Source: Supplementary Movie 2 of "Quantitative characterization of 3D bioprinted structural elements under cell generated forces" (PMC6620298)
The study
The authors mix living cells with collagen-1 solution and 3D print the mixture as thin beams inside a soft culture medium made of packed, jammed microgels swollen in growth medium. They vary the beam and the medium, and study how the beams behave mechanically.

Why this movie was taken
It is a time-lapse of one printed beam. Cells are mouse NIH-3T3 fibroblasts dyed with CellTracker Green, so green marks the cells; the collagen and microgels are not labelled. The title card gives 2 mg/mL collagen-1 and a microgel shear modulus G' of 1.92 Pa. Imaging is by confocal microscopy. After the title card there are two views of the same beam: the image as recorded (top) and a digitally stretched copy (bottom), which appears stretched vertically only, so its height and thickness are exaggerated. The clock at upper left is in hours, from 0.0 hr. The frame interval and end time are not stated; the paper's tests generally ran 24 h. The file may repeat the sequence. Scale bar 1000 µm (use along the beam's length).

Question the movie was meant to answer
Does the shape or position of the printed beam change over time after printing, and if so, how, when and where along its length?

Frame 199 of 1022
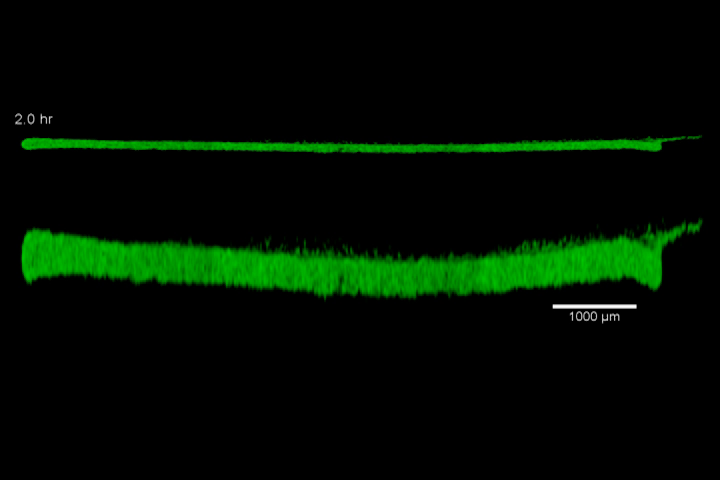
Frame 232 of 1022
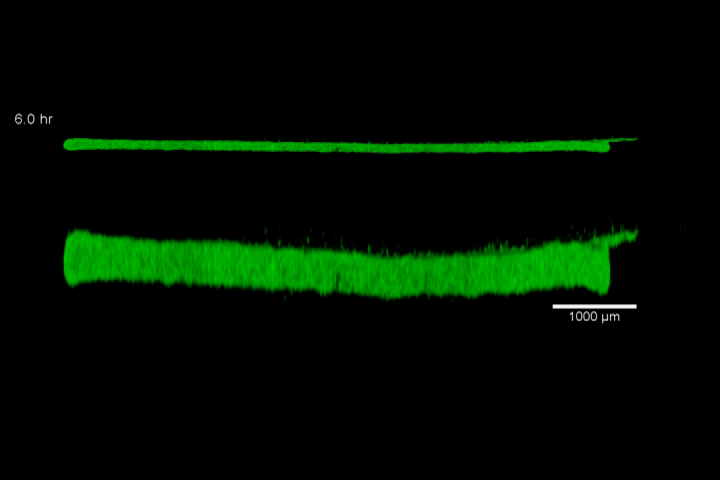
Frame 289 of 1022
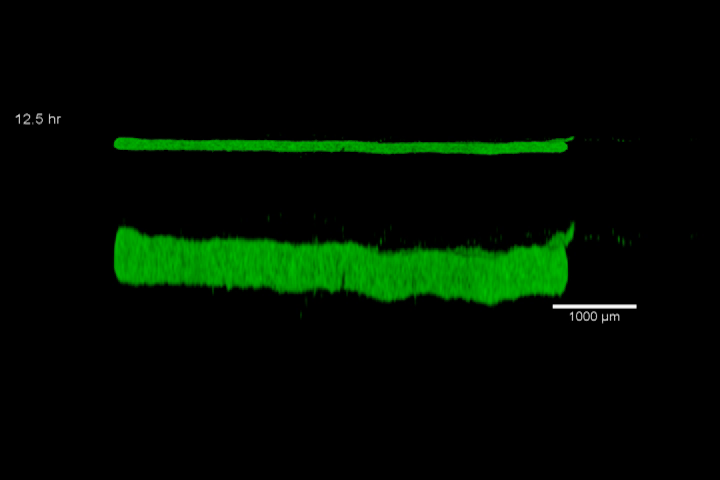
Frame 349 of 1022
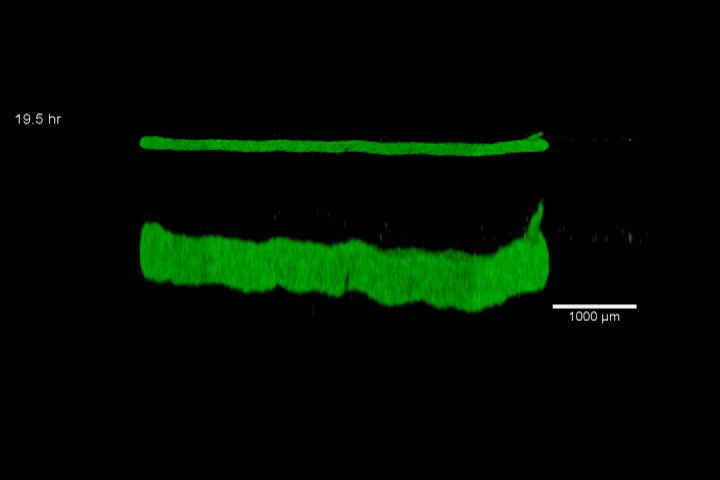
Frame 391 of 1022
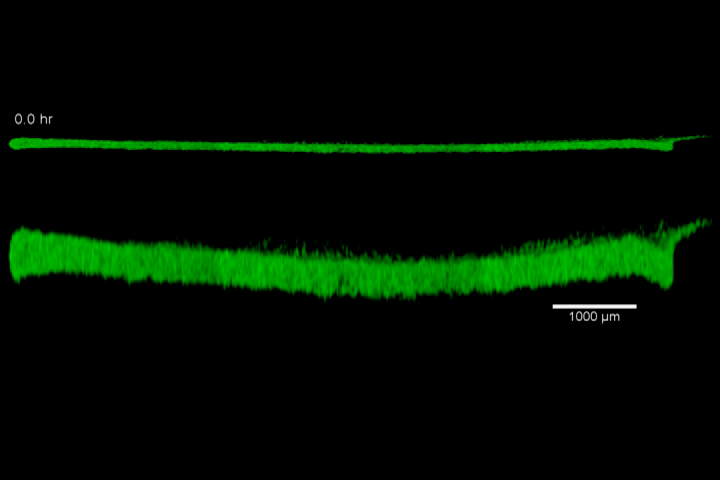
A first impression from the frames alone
Shortening with thickening leaves estimated volume nearly unchanged, unlike a gel mainly squeezed dry. Seen: length falls almost 40% and visible thickness grows by roughly a third. If depth grows equally, the product is close to its starting value. Established: floating fibroblast-collagen gels commonly expel fluid and lose volume. Inference: contraction here may be strongly directional, perhaps from fibrils aligned by extrusion or cells elongated along the beam. Fringe incorporation and projection could inflate thickness, and the unseen depth could shrink instead.

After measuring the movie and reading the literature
Contracting cell-gel beam shortens and visibly fattens
One printed thread of fibroblasts and collagen lost about 39% of its length in 19.5 hours while looking roughly a third to a half thicker, so the outline filled by its cells, seen from one side and assumed round, did not lose volume (estimates +7% to +41%), although the gel itself was never imaged.

Depth and collagen were never imaged in these movies, so the volume of the gel is untested. What can be measured is the outline of green cells from one side.

Fibroblasts in a floating collagen gel usually draw the network together and squeeze out fluid. This beam becomes shorter and fatter. Between 0 and 19.5 h it loses 39% of its length and gains 32-39% in visible thickness at fixed thresholds, or 37-47% after the fringe is removed, with all five fifths thickening. Streaks converge along its whole length, so the shortening is distributed. If the section is round, apparent volume changes by +7% at the most lenient threshold and up to +41% at the strictest. 'Not reduced' is safe; 'nearly unchanged' holds only at the lenient end. The file replays one beam.

Width rises as length falls in 3 of 3 beam movies. Movie 4 shortens 14% with the proxy down 4-5%. Movie 3 ends 23-30% up, but most of that rise came before any shortening; during shortening it rose only 5-10%. That early widening counts against a pure reshaping account and for growth of the cell envelope. So do the stills of Fig 2a, where the proxy seems to rise 1.4 to 2.4-fold, read by eye.

The interpretation is partly supported. Directional contraction is the best reading, about 50%. Its cause is untested: aligned fibrils or cells would do it, and so would a tense surface layer, which fits the smoothing surface and rounded end. The main rival, about 30%, is that cells spread, move out or divide while the collagen compacts. A fall in depth to about 0.6 would be enough to halve the volume and cannot be excluded; the circular section reported in the supplement is for cell-free collagen beams.

The source paper shows shorter, thicker beams in Figs 2a and 4a and corrects collagen concentration for a volume change of unstated direction. I found no statement or plot of the relation, though Figs 1, 3, 5, 6 and 7 were not opened as images. Two of two beams that did not shorten look thinner at 24 h, under different conditions. Actomyosin sheets, by contrast, lose thickness and expel solvent as they contract. What is left as new is modest: a number for the length-thickness relation, and no strong apparent volume loss in three movies.

A decisive check would be end-on sections of the original stacks at 0 and 24 h with collagen imaged by reflection.

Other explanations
1. Cell envelope, not gel (about 30% as main cause; likely contributes). Only cells are green; spreading, outward movement into the roughly 25 um mixed zone, or division could widen the outline while collagen compacts. For: Movie 3 (GFP GL261) widened with no shortening, sum D^2 +17-18%, though its total signal also rose about 13%; proxy above 1 in Movie 2; the excess looks larger in thinner Fig 2a beams (by eye). Against: 2 of 2 non-shortening still beams thin rather than widen; Movie 4 widens little.
2. Depth shrank (about 12%). With D +37% and L x 0.61, equal three-way compaction would need depth near 0.27 of start; merely halving the volume would need only about 0.6. No end-on view excludes either. Against: nothing known in an isotropic bath favours one transverse axis; related beams reported circular.
3. Fringe, threshold or display scaling (about 5% as sole cause). Against: survives fringe removal and appears at all thresholds; constant blur would hide relative thickening. For: size depends on threshold (+7 to +41%), and patchy cells at 0 h may be undercounted at strict levels.
4. Buckling, tilt or folding (under 5%): slopes in the raw view are tiny and markers converge along the beam.
Not usable: summed intensity fell 21%; projection, dye loss and bleaching prevent reading it as volume.

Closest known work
Nearest, PMC6620298 (source, opened): the same beams. Stills already show shortening with thickening; volume change is mentioned without direction; radial thinning of an axially fixed beam is noted. Left as new: only the quantified length-thickness relation and the apparent absence of volume loss in 3 movies.
PMC6018151 (opened): contracting, buckling actomyosin sheets. Same: thin gel contracting from within. Differs: solvent expelled and thickness falls from 160 to about 50 um; no cells or collagen.
PMC13336075 (opened, passages): iPSC constructs in granular support shrink and morph, citing earlier fibroblast-collagen shape-morphing in granular supports. That cited paper was not found or opened and could contain this result.
PMC6702460 (search abstract only): fibroblast collagen gel contraction read as diameter or area.
PMC2691583 (search abstract only): strain aligns and densifies collagen; bears on the alignment idea.

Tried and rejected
Raw-view window in a check cropped the beam: redone in a check. Fringe as cause: rejected by opening. Threshold artefact: rejected for sign, not for size. Replay as replication: rejected. Raw and stretched views as two measurements: rejected, one is a copy. Integrated fluorescence as volume: rejected. Figure files were not reachable in Python, so figure ratios are by eye. Fibre alignment: not testable in the beam movies. Movie 3 as clean support: withdrawn, since most widening preceded shortening. Six searches, titles and abstracts of open papers only, found no statement of this result.

